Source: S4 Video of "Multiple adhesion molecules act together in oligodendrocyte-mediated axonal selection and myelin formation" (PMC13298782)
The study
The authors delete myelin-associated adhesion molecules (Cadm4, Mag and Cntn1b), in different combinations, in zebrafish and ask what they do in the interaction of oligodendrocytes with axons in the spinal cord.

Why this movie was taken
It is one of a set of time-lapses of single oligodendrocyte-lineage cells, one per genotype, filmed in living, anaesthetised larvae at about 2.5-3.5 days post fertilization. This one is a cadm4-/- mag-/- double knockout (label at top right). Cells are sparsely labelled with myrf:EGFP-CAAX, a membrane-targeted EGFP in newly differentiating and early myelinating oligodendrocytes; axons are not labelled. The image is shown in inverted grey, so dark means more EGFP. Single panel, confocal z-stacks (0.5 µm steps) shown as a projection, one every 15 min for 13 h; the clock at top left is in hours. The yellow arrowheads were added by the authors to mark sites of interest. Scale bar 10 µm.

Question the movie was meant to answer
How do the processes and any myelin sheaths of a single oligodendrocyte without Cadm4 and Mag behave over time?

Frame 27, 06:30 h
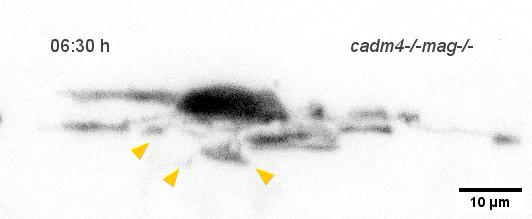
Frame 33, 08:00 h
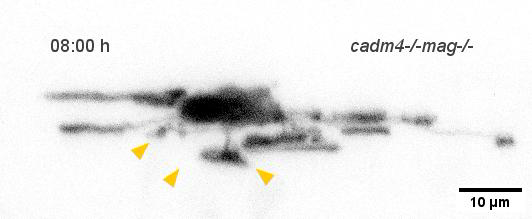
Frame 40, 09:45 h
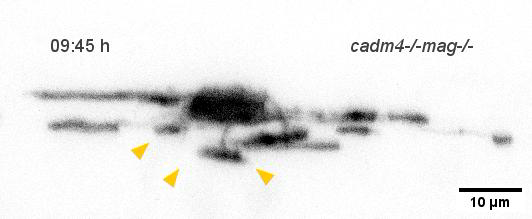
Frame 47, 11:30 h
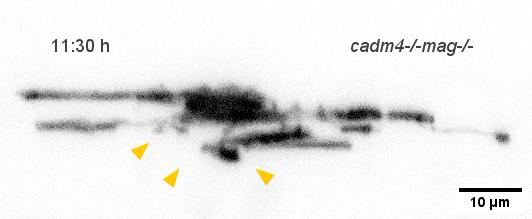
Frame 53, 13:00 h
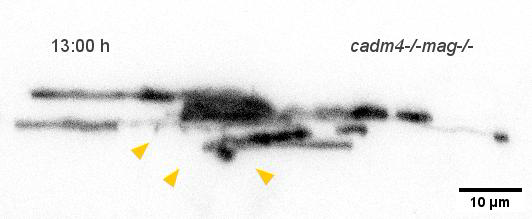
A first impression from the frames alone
A sheath-like segment slides along its track at nearly constant length, then its inner end stops and it elongates. Seen: from about 07:00 to 10:15 both ends of this segment move away from the soma by roughly 2.5-3 µm, while its length stays near 10 µm. From about 11:00 the inner end holds while the outer end advances, most quickly between 11:30 and 11:45, and the segment reaches about 16 µm. The soma does not move in that direction, so whole-field drift is unlikely. Established: nascent sheaths usually lengthen at one or both edges, and adhesion is expected to resist displacement along the axon. Inference: without Cadm4 and Mag the contact may at first be held too weakly to anchor, so it moves as a unit or extends in front while retracting behind. A later adhesive step, perhaps at the paranode, may then fix the inner end. The notes recorded one part of the shift but not the slide-then-anchor sequence.

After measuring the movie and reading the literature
Young myelin segment shifts outward, then lengthens
In one cell of a fish lacking two adhesion proteins, one young myelin segment grew at its outer end while its inner end drew back about 2 micrometres and then stayed put; whether this needs the missing proteins could not be tested.

What could not be tested comes first. There is no labelled axon, junction marker, membrane mark or z-stack, and this is one segment in one cell. Neither sliding, nor anchoring, nor a role for the missing Cadm4 and Mag can be tested directly.

Each myelin sheath begins as a short membrane tube whose two edges can grow or withdraw separately. The first reader saw one tube slide outward at constant length and then anchor.

The movement is real. Between 07:00 and 10:15 the outer end advances about 3 µm and the inner end withdraws about 2.4 µm; then the inner end stays put and the segment reaches about 16 µm. Drift in that window explains only a small part: the background moves at most 0.5 px/h, and sheaths on the other side of the cell are nearly still.

It is not a clean slide. The ends move at different speeds and the segment lengthens by about 1 µm meanwhile. Before 07:00 it was already lengthening. In image coordinates its inner end was then nearly still, which would argue against a late gain of adhesion. That depends on the reference: corrected with the right-hand background patch, the early inner end moves as fast as during the 'slide' and the outer end slows afterwards. An early hold is therefore possible, not shown.

The best reading is independent behaviour of the two edges. A thin tail remains where the inner end had been, and signal is lost there while more is gained at the front. This is inferred; the interior carries no trackable mark.

The other movies do not settle genotype dependence: 0 of 5 opened gives a clean repeat. In S1, with no mutation stated, one sheath moves left (ends -1.6 and -1.1 µm, frames 2-8) and another right (+0.8 and +1.3 µm, frames 1-8), with lengths changing by about 0.5 µm. Those fits are noisy, and sheaths at different heights moving oppositely could reflect tissue shear. In wild-type S2 a segment travels with its tissue. S6 is ambiguous, S3 gave no clear case, and S5 was only viewed.

The paper counts retracted and stabilised sheaths (Fig 2J-L); the passages read do not track both ends. The nearest paper opened, PMC6805957, reports wild-type extension of 1.1 µm/h, near this outer end's rate. What remains new is a single described segment with its two ends tracked, an ordinary case of nascent-sheath dynamics.

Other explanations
1. Sliding as a unit on a weak contact, then paranodal anchoring (first reader). About 0.12. For: both ends move the same way for about 3 h, then the inner end stops. Against: different end speeds; net signal gain in front; possible early hold (reference-dependent). Needed tests that cannot be run: a membrane mark, labelled axon, junction marker, more cells per genotype.

2. Movement of the axon or local tissue, as sole cause about 0.13, and a likely partial contributor. For: in S2 a segment moves 27/21 px (outer/inner) between frames 25 and 53 while the background moves about 20 px; in this movie the bend moves from x about 100 at frame 34 to 85 at frame 42 and 80 at frame 53, though its position is poorly defined before frame 36 (amplitude 1.6-2.3 px). Against: background drift at most 0.5 px/h in frames 29-42 and stable right-hand sheaths.

3. Projection effect: an overlapping process or a z-hidden inner end. About 0.10. The thin process beside the inner end makes its boundary threshold-dependent; z-stacks are unavailable.

4. Display scaling or bleaching. Unlikely: plateau about 90-121 after frame 29. The 35% and 50% thresholds agree to about 5 px in most frames; exceptions exist, and the 50% outer end fails at frame 52.

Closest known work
Nearest: PMC6805957 (opened, passages): zebrafish adhesion mutants, sheath extension 1.1±0.33 µm/h in wild type and 0.38±0.29 in cntn1b-/-mag-/-, with retractions. Same system and a rate like our outer end. It measures length, not each end, in the passages read. Left as new: only one described segment in cadm4-/-mag-/- with its two ends tracked separately.
PMC8445327 (opened, passages): sheaths grow into heminodal domains; growing and retracting sheaths. No paired end tracking found.
PMC10198724 (opened, passages): repeated ensheathment and loss on the same axonal domain; not displacement.
PMC5387178 (opened, passages): the paranodal complex promotes convergence of process tips in mice; different mutants and method.
PMC7523326 (opened, passages): early growth and stabilisation; no displacement passage found.
PMC6912162 (abstract only): Neurofascin in sheath growth and targeting.

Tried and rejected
First background registration: static arrowheads in the region; redone. Interior texture: inconclusive. Track bend: cannot separate sliding from edge growth, since a segment sliding along a bent axon leaves the bend in place. S2 short segment: equals tissue drift. S6 distal segment: outer x 135 to about 113 in frames 31-43, inner dip about 184 to 171, but the dip merges with a neighbour and the background is noisy. Upper-left tip in a check followed the wrong structure. S1: the first upper-sheath fit used a wrong row window and was replaced. Lower sheath frame 1 (L 179, R 345) was left out because its left end jumps 35 px by frame 2; including it makes the shift larger. Lower sheath right end drops to 278 at frame 5 and upper sheath left end peaks at 129, so single-frame error is around 1 µm. The upper sheath moves right, the lower left and the middle-left sheath's left end only -9 px, a pattern that tissue shear could give; my first report treated opposite directions as enough, and that is withdrawn.

